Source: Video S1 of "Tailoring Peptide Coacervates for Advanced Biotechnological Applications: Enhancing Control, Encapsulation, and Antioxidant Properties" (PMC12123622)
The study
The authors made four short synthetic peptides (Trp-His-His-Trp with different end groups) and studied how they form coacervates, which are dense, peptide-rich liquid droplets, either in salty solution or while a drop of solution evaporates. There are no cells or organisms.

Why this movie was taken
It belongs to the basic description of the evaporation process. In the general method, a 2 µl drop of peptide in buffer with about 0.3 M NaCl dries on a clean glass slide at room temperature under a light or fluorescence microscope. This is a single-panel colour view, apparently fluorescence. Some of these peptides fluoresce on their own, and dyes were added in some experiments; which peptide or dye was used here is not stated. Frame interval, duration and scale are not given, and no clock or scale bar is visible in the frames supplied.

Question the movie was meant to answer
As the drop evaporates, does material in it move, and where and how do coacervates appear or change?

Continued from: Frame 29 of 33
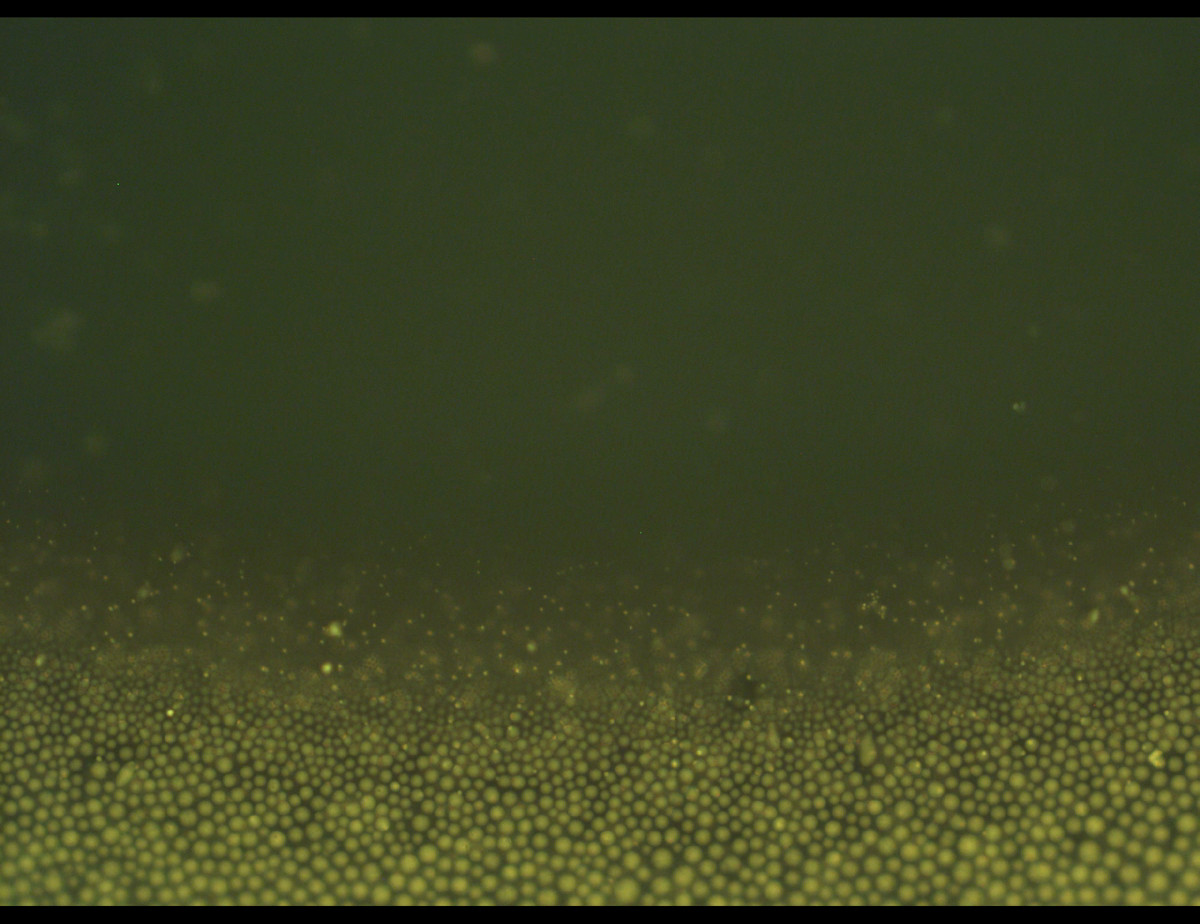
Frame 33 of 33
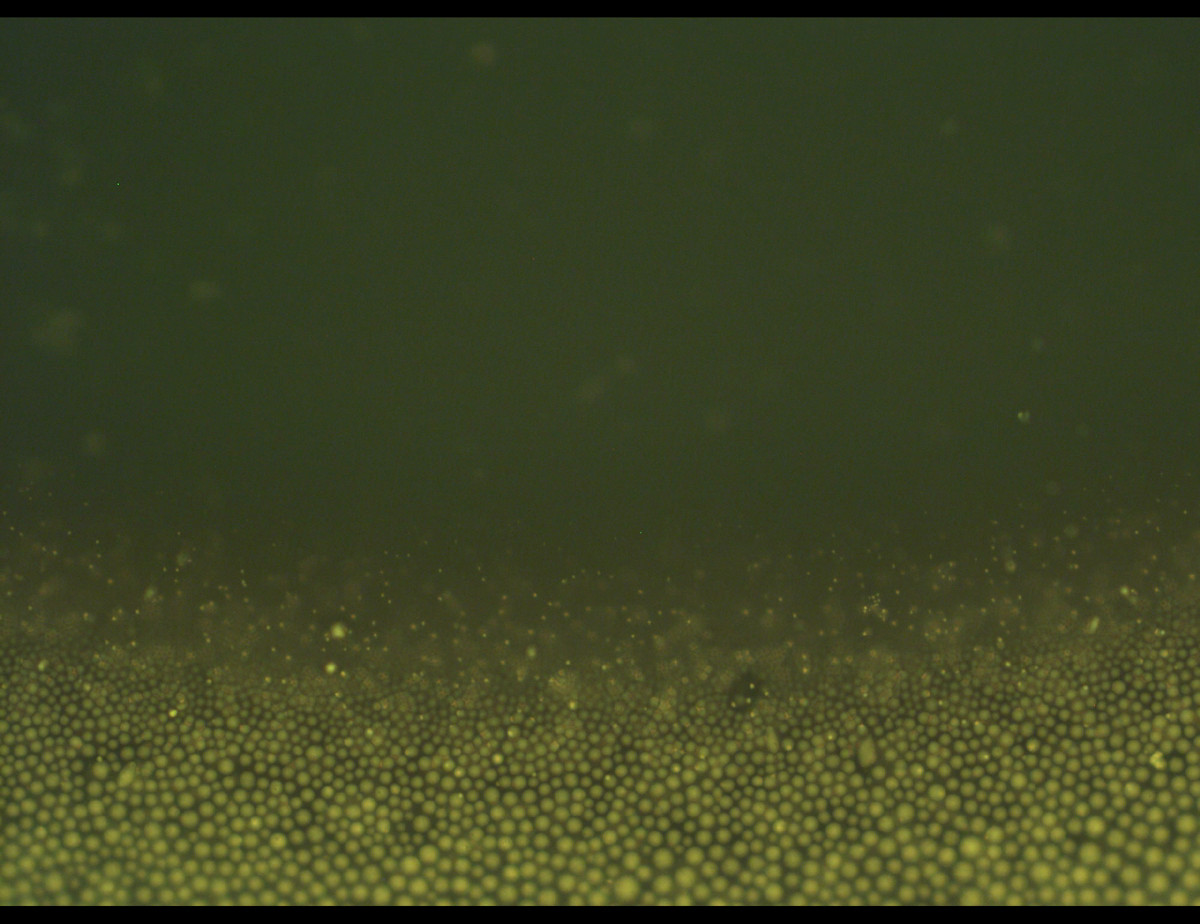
The drop's dark patch widens again slightly instead of finishing its refill: haze that had covered one side thins. Small bright coacervates now stand out inside it, and at least one has drifted in from the patch's inner border with the outward flow. They cross without being blocked, while the patch hardly moves, so they probably travel at a different height from the gap. A solid salt crystal fits poorly; a gap in a slow, hazy coacervate layer is likelier, though a bubble is not excluded.

The drop otherwise keeps its opposing flows. The lone body moves outward and the inner pair inward by similar amounts, while the two fringe droplets slip almost purely along the front. Faint specks again reach farther inward, which suggests, without proving, local condensation as solute concentrates.

The packed coacervates largely hold their places, but neighbours still merge and round up. Over the whole movie the outer packed droplets become about one-fifth fewer and about one-eighth wider, while covering the same area, as expected if coalescence dominates there. Meanwhile the speck limit and packed edge advance several droplet diameters inward against the outward flow. Where the first droplets formed remains unseen.

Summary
A salty peptide drop dries on glass, concentrating peptide and salt until peptide-rich coacervates separate from dilute liquid. At frame 1 a packed band already exists, grading from large droplets, probably nearer the unseen rim, to specks farther in. Throughout frames 1–33, fine specks, a lone body and two larger fringe droplets move outward, probably with liquid replacing evaporated water. Much of this material also slips along the front, while an inner pair drifts steadily inward, suggesting circulation.

The coacervate zone grows in every interval against that outward drift. The speck limit and packed edge advance inward by roughly six to nine packed-droplet diameters over the movie. Behind them, neighbouring coacervates repeatedly touch, merge and round up. In the outermost zone in view, droplet number falls by about a fifth and mean radius rises by about an eighth, with no change in covered area. A local dark patch opens abruptly between frames 23 and 24, narrows slightly, then widens again by frame 33.

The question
Largely answered for this field. Material clearly moves: specks and the lone body go outward, the inner pair inward, and the packed layer creeps outward much more slowly. Coacervates newly appear at the inner fringe. Sharp specks in the liquid inward of most of the first frame's fringe rise from about 12 to 136, and newly visible ones start faint and then brighten. Bodies fixed in the clear liquid keep the same blur, so a general focus change does not explain this. Local condensation is the simplest reading, although single specks could still drift into focus. In another drying drop, PEG–dextran, droplets nucleated at the rim and were carried inward by surface-tension-driven flow [PMC8160217]; here the specks move outward while their limit moves inward, so inward transport of the fringe does not explain its advance. Packed droplets enlarge by coalescence, seen directly in every interval; condensation and ripening may add to it. The first coacervates formed before frame 1, and the rim is out of view. Without time or scale, rates cannot be given.

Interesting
1. A loose, branched cluster of specks emerges in nearly empty liquid by frame 9. Its members become brighter and more numerous, and it creeps outward more slowly than free specks. Many still touch without fully merging at frame 33. Small coacervates may be condensing on an unseen aggregate or surface patch. Confidence: high for the cluster and its brightening, low for the cause. Test with high-magnification confocal imaging, photobleaching recovery and surface-treated glass.

2. Two droplets that fuse near the bright clump lose most of their elongation within two or three frames, yet an elongated body in the packed layer, beaded at first and a smooth teardrop by frame 17, keeps its roughly two-to-one shape to frame 33. It may be partly gelled, pinned to a surface, or wrapped around a solid aggregate. Confidence: high for the contrast, low for the cause. Test with photobleaching recovery, confocal stacks and polarised light.

3. The dark patch falls to the brightness of clear liquid almost within one frame, then stays nearly in place while specks cross it. It may be a gap in a slow, hazy coacervate layer opened by sudden merging, less probably a stuck bubble. Confidence: high that it is real and local, low for its cause. Test with simultaneous brightfield and confocal depth imaging, with polarised light to check for crystals.

